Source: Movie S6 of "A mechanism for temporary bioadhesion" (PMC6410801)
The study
The authors ask how the marine flatworm Macrostomum lignano repeatedly attaches to and releases from surfaces. The animal has a duo-gland system: many adhesive organs, each made of an adhesive gland cell, a releasing gland cell and a modified epidermal cell (anchor cell). They study the secreted material and test conditions that might interfere with attachment or release.

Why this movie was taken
It belongs to tests of the animal's attachment capacity, in which worms were pipetted by hand or kept on a shaker. It is a live observation of a squeezed animal with a detailed view of the tail plate, which carries the adhesive organs. No gene knockdown or added chemical is mentioned; whether this worm was pipetted or shaken beforehand is not stated. It is a single light-microscope view with no fluorescent marker mentioned. A text title card comes first. Frame interval, playback speed and scale are not given; many frames are repeats.

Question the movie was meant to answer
How do the tail plate and its adhesive organs behave in a living animal during attachment?

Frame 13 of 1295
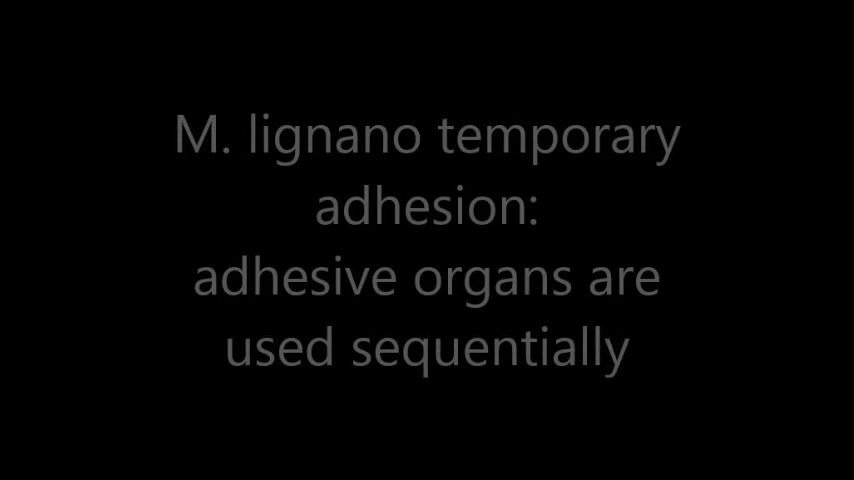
*Macrostomum lignano* is a small, transparent marine flatworm that glues its tail to a surface and frees itself within seconds, over and over. From other work, about 130 adhesive organs lie in a horseshoe along the ventral rim of the tail plate. In each, the necks of an adhesive gland cell and a releasing gland cell pass through a modified epidermal anchor cell, whose stiff microvilli form a collar around the openings. The adhesive gland secretes two large proteins: Mlig-ap2 binds the substrate, while Mlig-ap1 links it to the glycocalyx over the microvilli. The authors propose that a negatively charged molecule from the releasing gland disrupts Mlig-ap1's hold on the cell surface, so that the worm leaves its glue behind as a footprint.

Because the glue is abandoned, each attachment should use up stored secretion. Using only some organs at a time would spare the rest and could let a worm attach repeatedly, which is what the handling and shaking tests challenge. The squeezed tail plate should show whether organs grip and release together or in turn.

No animal is visible yet, so its attachment state is unknown. The title card states the authors' conclusion, "adhesive organs are used sequentially", which the coming frames must support.

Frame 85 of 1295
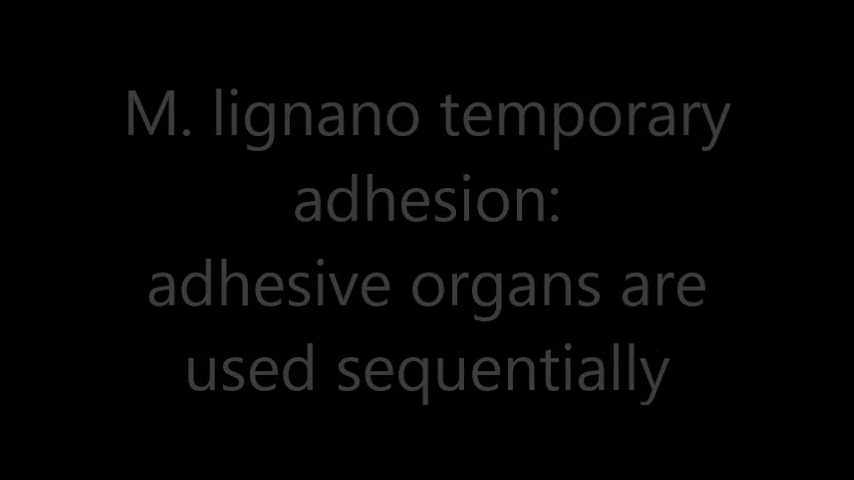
The worm has still not appeared; the title card only fades, so this interval tells us nothing about whether its adhesive organs are gripping, releasing or at rest.

When the tail plate comes into view, an organ that is holding should betray itself mechanically: as the body muscles pull, its tip should stay fixed to the surface while the tissue behind it stretches, and it should recoil once freed. Organs not in use should simply move with the tail. "Sequential use" could mean two different things. The worm may recruit different organs for successive attachments, or it may glue many at once and then free them one after another as the tail edge peels away. Only the first would clearly spare stored secretion, so telling them apart requires following individual organs through more than one attachment. Squeezing could also press some organs against the surface unevenly.

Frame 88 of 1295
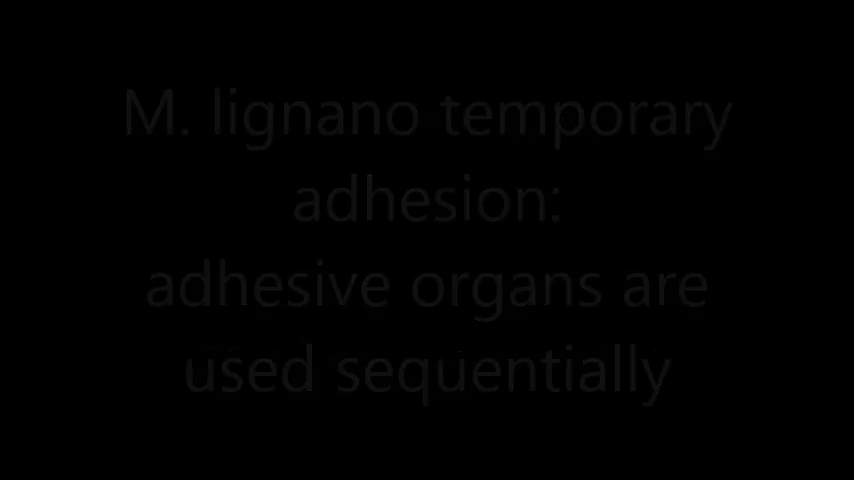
The worm is still out of view: the title card has nearly faded out, and no tail plate or adhesive organ can be seen, so this interval says nothing about gripping or release. The idea of sequential use remains the authors' claim, not yet something the movie has shown.

One caution applies before the animal appears. Squeezing probably flattens the tail plate and brings rim organs into contact with glass that they might not touch in a freely moving worm. Contact alone therefore will not count as attachment; an organ has to resist the pull of the body muscles. Likewise, an organ that lets go could have been freed by releasing-gland secretion or simply torn loose by force, and an unlabelled view of its tip may not separate the two.

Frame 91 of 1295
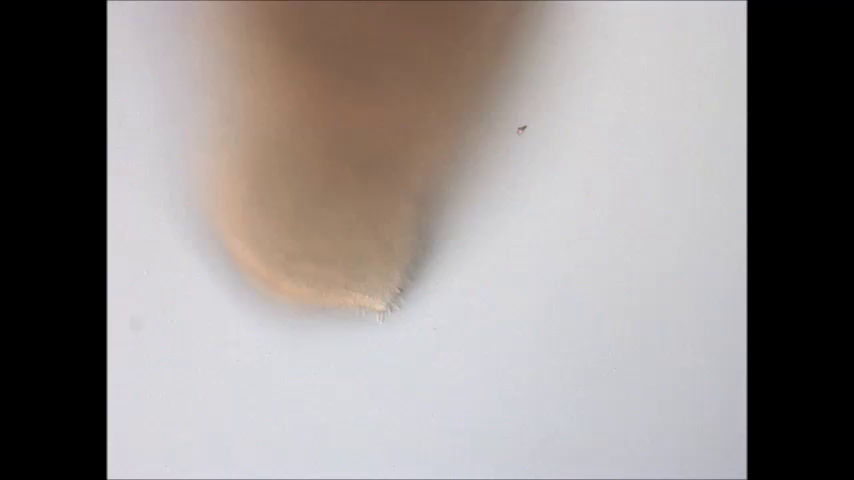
The worm's tail plate is now in view and may be holding on by only a few adhesive organs at one corner of its rim. There, short finger-like tips stand out from the edge, probably adhesive papillae, each an anchor cell with the gland necks running through it, although stiff sensory cilia also line this margin in flatworms. The tissue behind them narrows to a blunt point, while the opposite corner stays broadly rounded. A small group of organs fixed to the glass, with body muscles pulling against them, would draw out the rim this way, but a local muscle contraction could do the same.

Only this corner is in sharp focus, so organs elsewhere may be hidden rather than idle. The blurred trunk and much of the rim appear to lie off the focal plane, so my earlier suggestion that squeezing flattens the tail plate onto the glass looks too strong. Neither grip under load nor sequential use has been shown yet.

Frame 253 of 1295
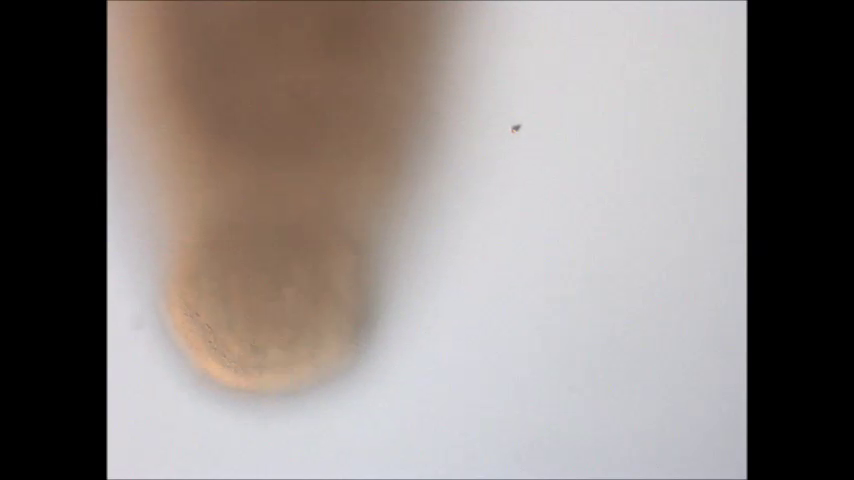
The worm has held on by one corner of its tail rim and has now let go there. While attached, the trunk swings, stretches thin and then shortens and thickens, yet the marked corner with its finger-like tips stays almost in place. That is the resistance to body-muscle pull I asked for. It makes glued adhesive organs a better explanation than local muscle contraction for the drawn-out corner, with Mlig-ap2 and Mlig-ap1 presumably carrying the load.

Ruffling along the neighbouring rim sharpens during the stretch, so more organs may have been holding than the corner alone.

Release comes late and quickly: the corner vanishes, the rim springs round, and the tail shifts sideways and further rearward. That rearward shift gives no hint that a headward pull tore it loose, but releasing-gland secretion remains a guess. The opposite rim now shows a row of small, sharp marks, possibly other organs reaching the glass. Their grip, and therefore sequential use, is still unproven.

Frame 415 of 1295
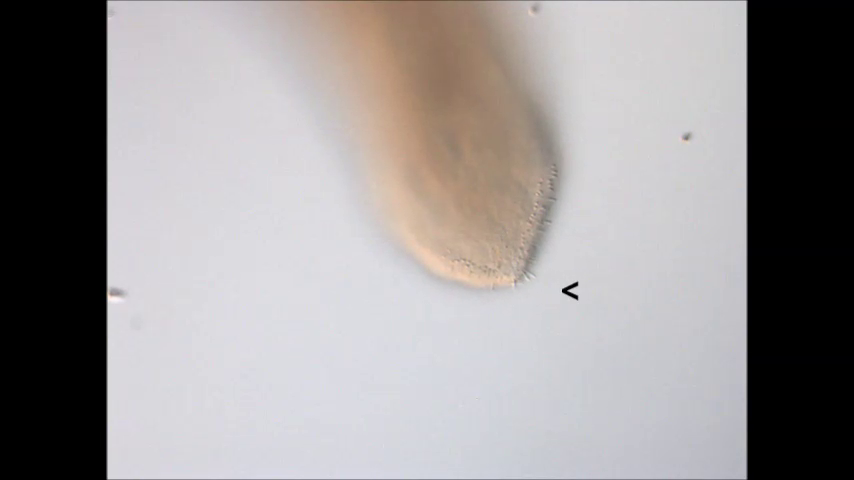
The worm takes hold again, at a corner of the tail rim beside the mark. The trunk swings toward the opposite flank and the rim headward of the corner is drawn inward and straightens, while the corner with its finger-like tips stays nearly still and sharpens into an angle late in the interval. A few glued organs bearing the pull of the body muscles would explain this. Many tips along the straightened rim sharpen too, but those farther headward shift with the tissue, so they are probably not all firmly glued.

Before this, the free, rounded tail showed its sharp organ marks first on the opposite rim and then near the rear, as if the worm were rolling different organs toward the surface. It was then drawn headward, and this slide stopped as a row of tips sharpened along the marked flank, probably the moment of contact. The observer re-centred the view at that point, but the reference particle moved along with the tail, so nothing is missing. Relative to that particle, the new anchor lies about a quarter of a tail-plate width from the first, so the worm glued itself to fresh glass.

The organs I flagged on the opposite rim are not the ones now loaded; the hold seems to be back on the original flank. Repeated use of small groups is supported, but a change of organs between attachments is not.

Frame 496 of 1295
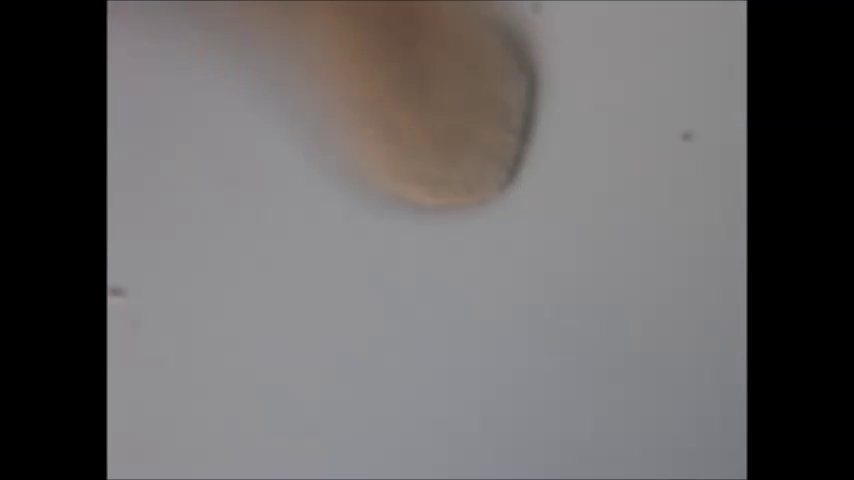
The worm keeps its hold at the marked corner for most of this interval and then lets go. While it holds, the trunk shifts only slightly and the corner's finger-like tips hardly move, so the same few glued organs probably still carry the load. Along the rear rim, the row of small organ marks lengthens toward the opposite flank, while those at the headward end of the straightened rim soften. The tail plate is probably tilting, bringing rear organs toward the glass, but none is seen to resist a pull.

Release falls in a short late gap: the tail has rounded up, lost its angular corner and drawn well headward past unmoved debris. Unlike the first release, this direction fits stored muscle tension recoiling, so tearing cannot be excluded beside chemical release. No glue footprint is visible where the corner sat, though the clip is fading and blurred.

The worm has thus shown two holds and two releases, both apparently on the same flank. That shows reuse of small groups, not yet a switch between them.

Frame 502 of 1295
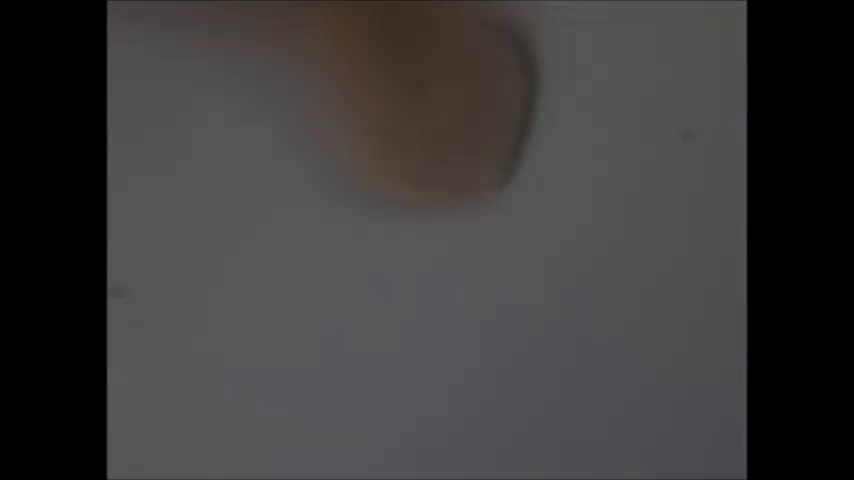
The worm's tail plate stays free and rounded, with no corner drawn out and no tips under load, so it has not visibly taken hold again since the second release. The tail barely moves relative to the nearby debris, which suggests that the headward recoil was already over. However, so few frames, some of them probably repeats, cannot show whether the body muscles have relaxed. The dimming is the clip fading out and says nothing about the tissue. It also hides the individual adhesive organs and any faint glue left behind.

This clip therefore ends with the evidence unchanged: the worm held and released twice with small parts of its rim, but no handover from one group of organs to another was seen. If the animal returns, a hold under load on the opposite flank or rear rim would be the clearest support for sequential use.

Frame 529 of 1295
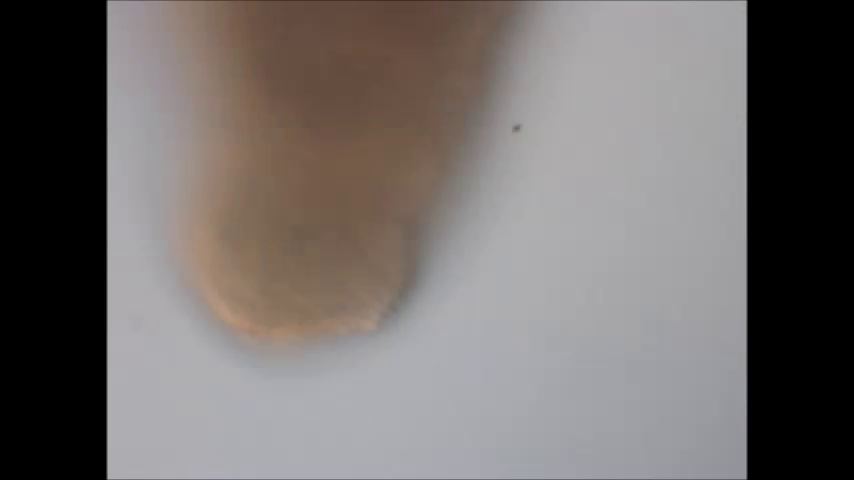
The worm is shown once more in its first hold. The tail outline, the thick trunk and the nearby particle match the earlier view of that attachment, so this is a replay of the same event and not a later grip or another animal. The tail is therefore not free: its small blunt corner is the one already seen to hold while the trunk stretched.

The tail plate slides a little rearward and the corner gives slightly with it. The body muscles are probably pressing the tail rearward for a moment, so that soft tissue sags past organs whose tips keep their grip. The rim around the corner becomes crisper, which fits the adhesive organs lying near the surface, although the fade-in exaggerates this change. The trunk above remains blurred, so it probably sits off the focal plane while the tail tip reaches down.

Seeing the same hold again offers a second look at its details but adds nothing to the number of attachments, and comparing the two showings cannot reveal a handover between organs.

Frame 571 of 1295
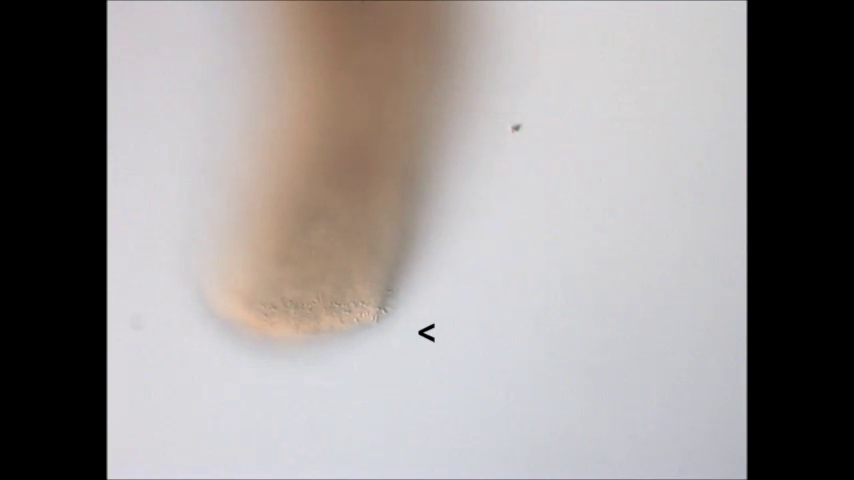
The worm pulls against the corner that anchors its first hold, seen here a second time. The trunk swings and thins to about half its width and the tail plate's sides are drawn in, while the corner beside the mark creeps headward by only about a twentieth of the tail-plate width. Circular muscles could narrow the trunk on their own, but a corner that stays put as the body behind it deforms fits glued organs under load.

A row of small tips, probably adhesive papillae, comes into focus from that corner across much of the rear rim. Soft tissue shows beyond the row, which fits organs on the ventral face lying near the glass. The middle of the row and the opposite flank shift slightly more than the corner, so the corner probably carries most of the load and the other organs may only be touching. Other observations of this species agree: organs stretch slightly above the epithelium when they adhere, and only a few were used in one adhesion [PMC4016567].

The row's gradual appearance is not the onset of attachment, because the corner was already holding. It more likely reflects tilt of the tail plate, or focus. No organ has visibly let go, so a handover remains unshown.

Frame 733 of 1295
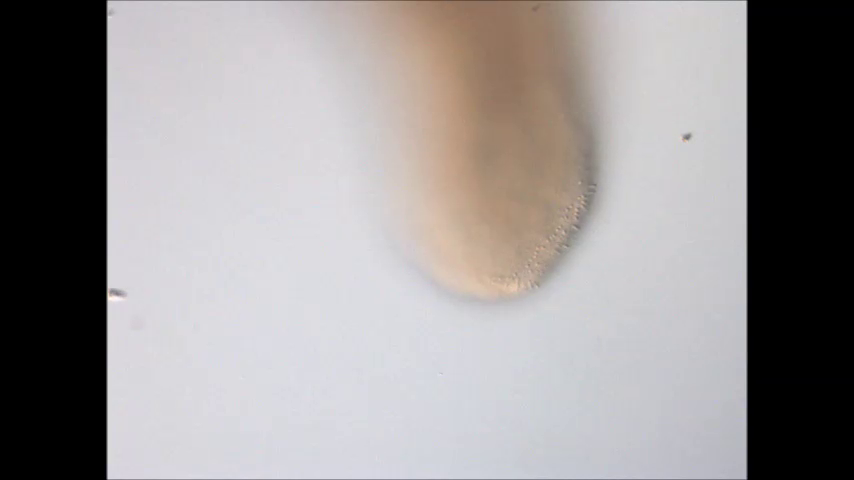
The worm contracts strongly against its glued corner and lets go, then settles a different stretch of rim onto the glass: its first release and the approach to its second hold, replayed. While the corner and its finger-like tips stay almost fixed, the trunk shortens and more than doubles in width and the opposite rim bulges rearward. Longitudinal muscles are probably drawing the body toward its anchor, reversing the earlier stretch.

The corner drifts slightly rearward and then gives way within a few frames, and the tail rounds up and moves sideways and rearward past unmoved debris. This is not headward recoil, which weakens tearing under tension and suits chemical release, though peeling remains possible. Being the same event, it counts as one example of rearward release, not two.

The free tail then narrows and is drawn headward. Small tips sharpen first on the opposite rim, then at the rear midline, then in a broad row along the marked flank, as if the tail were rolling over the glass. The headward slide ends as this last row sharpens, and the row then stays nearly still, which suggests contact although load is unproven. The observer moves the view at this moment without a break in the event. These organs may overlap the former corner group, so a handover is plausible but not shown.

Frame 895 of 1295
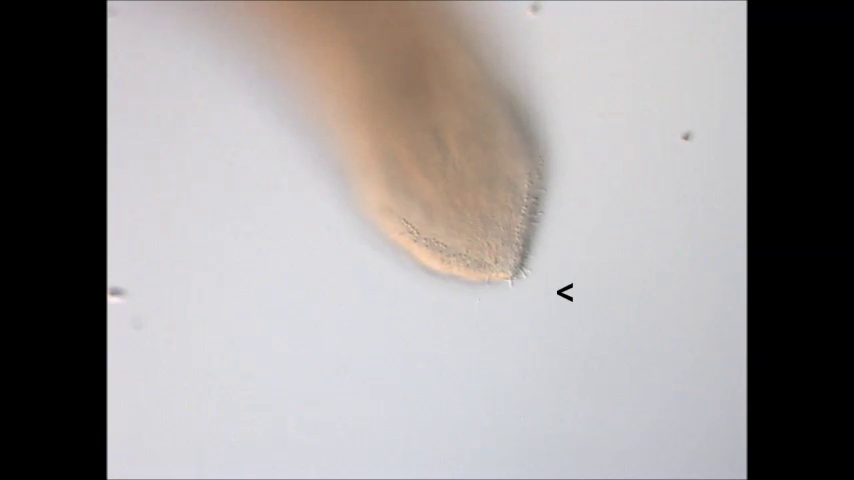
The worm pivots around a small glued corner at the rear end of the oblique organ row, in a second showing of its second hold. As the trunk swings toward the opposite flank, the headward end of the row sweeps inward by about a quarter of the tail-plate width and the rounded tail is drawn to an angle, while the corner shifts by only a few hundredths of that width. The main swing begins after a short quiet spell, stalls, and then continues more slowly. A few organs at the corner probably bear the muscle pull.

The broad row seemed to be in contact at first, but its headward tips travel with the tissue, so most are unloaded now, though some may have held briefly and let go.

A second row gradually sharpens from the corner along the opposite rear rim, probably the other arm of the ventral horseshoe tilting toward the glass. None of its organs yet resists a pull. The corner thus sits where both arms of the row can be seen, but without a landmark its organs cannot be matched to those of the first hold. The worm again holds by only a few organs, without a demonstrated handover.

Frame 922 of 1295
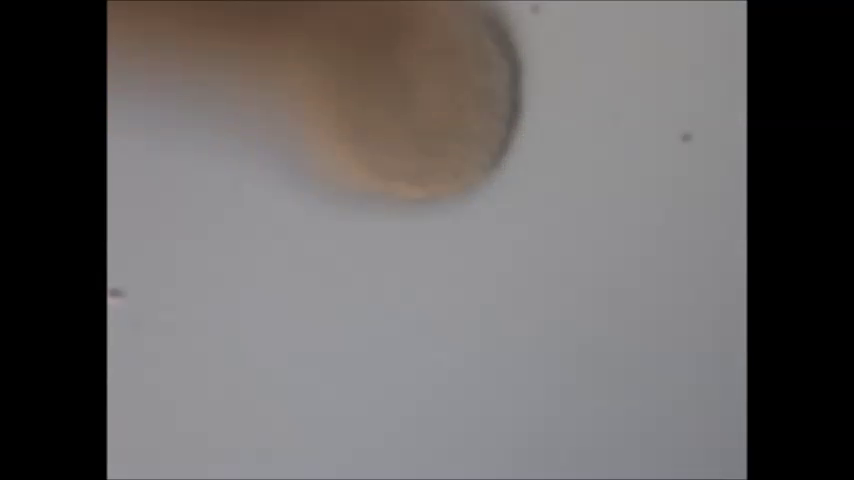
The worm lets go of its pivot corner, and the tail springs headward and rounds up. This is the second release again, now seen before the picture darkens. Release and recoil are quick: the corner first shifts headward past unmoved debris while still angular and tipped with fingers, so its grip is probably lost before the tissue relaxes. Within about six frames it has moved roughly a third of a tail-plate width. Soon afterward the angle is gone and the tail plate is broad and smooth. It then drifts only slightly, which fits discharge of tension stored in the stretched tail, with longitudinal muscle contraction probably helping to shorten it.

Unlike the first release, this one runs in the direction of the pull, so tearing is possible beside release by secretion. No footprint is evident on the bare glass where the corner sat.

The organs along the opposite rear rim travel with the tail, so they were not holding firmly. Fine radial lines near the former corner may be gland necks or slack epidermal folds. The clip fades with the tail apparently free and no handover between organ groups demonstrated.

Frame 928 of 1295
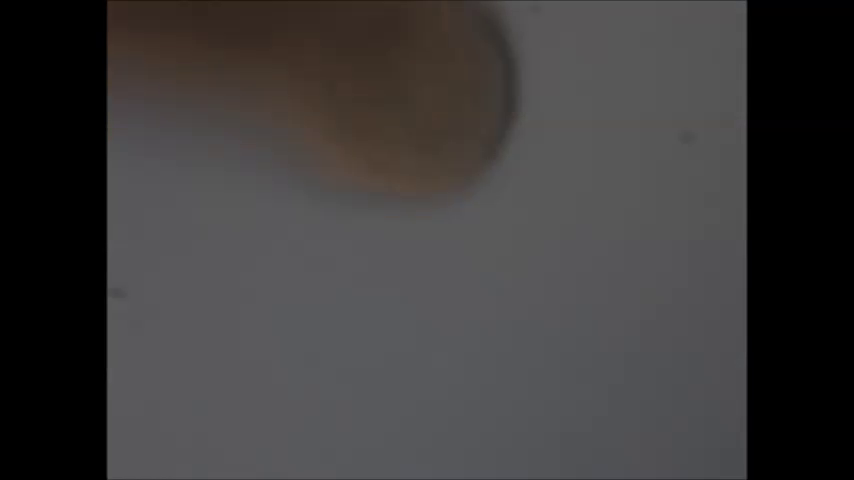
The worm's tail stays free and rounded: no corner is drawn out, no finger-like tips stand under load, and the rim shifts by no more than a sliver against unmoved debris. The recoil from the last release therefore seems complete, though so few frames cannot tell slack muscle from muscle holding a shortened posture. The dimming is only the clip fading, and it hides the adhesive organs and any faint glue left behind.

The second clip, being a replay, leaves the count where the first did: two apparent holds, each through a small part of the rim, and two releases, the first rearward and the second headward. That fits an economical use of stored secretion, since most organs seem unloaded at any one time. Whether the two holds used different organs remains open, because no group was followed clearly from one attachment to the next.

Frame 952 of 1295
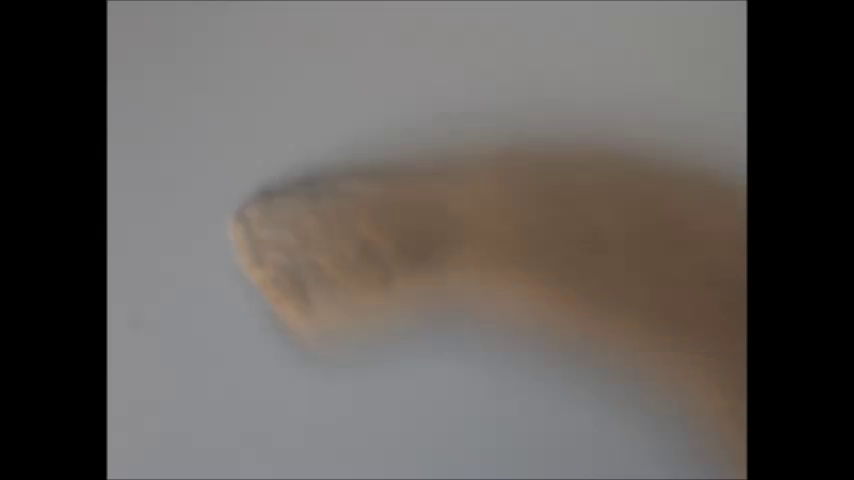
A third clip opens with the worm's trunk bent and its tail plate ending in a straight, oblique rear rim between two corners, instead of the rounded contour of the free tail. Adhesive organs glued along that rim could hold it straight, and a broad hold would differ from the single loaded corners seen before. Muscle contraction or a tilted tail plate could produce the same outline, however. Irregular creases in the tail plate are probably folded epidermis and underlying tissue, suggesting local shortening or compression; individual gland necks cannot be identified.

The rear rim and creases are clearer than the blurred trunk, so the tail tip probably again lies nearer the glass. The tail hardly moves while the picture brightens, which shows neither grip nor rest without a visible pull. The cut means that this posture did not develop from the previous release, and the organs cannot be matched to earlier groups.

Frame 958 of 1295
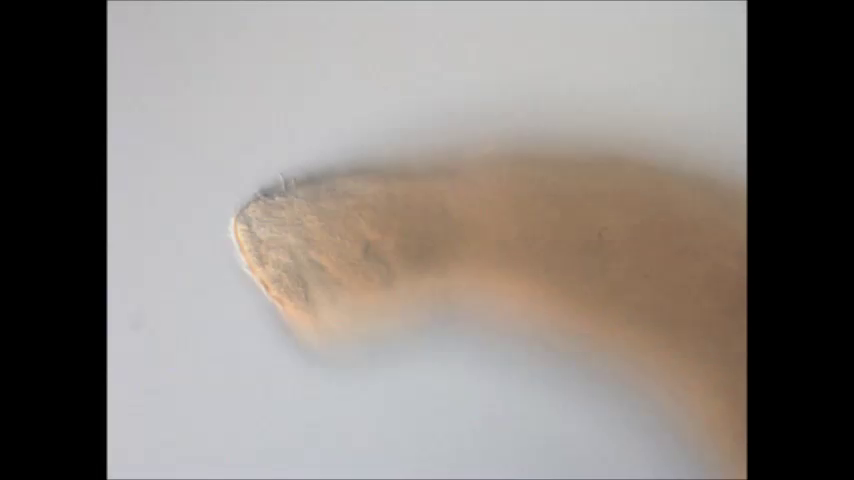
The worm holds the same bent posture, with its tail plate almost motionless, so it may be anchored or simply resting: no body-muscle pull has yet tested its adhesive organs. What is new is detail revealed as the fade-in ends, not a change in the tissue. Short streaks now line the inside of much of the oblique rear rim; they could be adhesive papillae or the gland necks that lead to them, and the ventral organs may still lie off the focal plane. One or two longer, hair-like processes stand out from the flank just headward of the sharper corner. Their length and thinness suit stiff sensory cilia, which could let the worm feel the surface before it glues, but papillae seen in profile along the arm of the horseshoe are not excluded.

The opposite corner stays soft, so the tail plate is probably tilted, with that end off the focal plane. This weakens my suggestion of a hold along the whole straight rim, since contact may involve only the sharp part. Fine lines running through the tail plate could be gland necks, epidermal folds or muscle fibres.

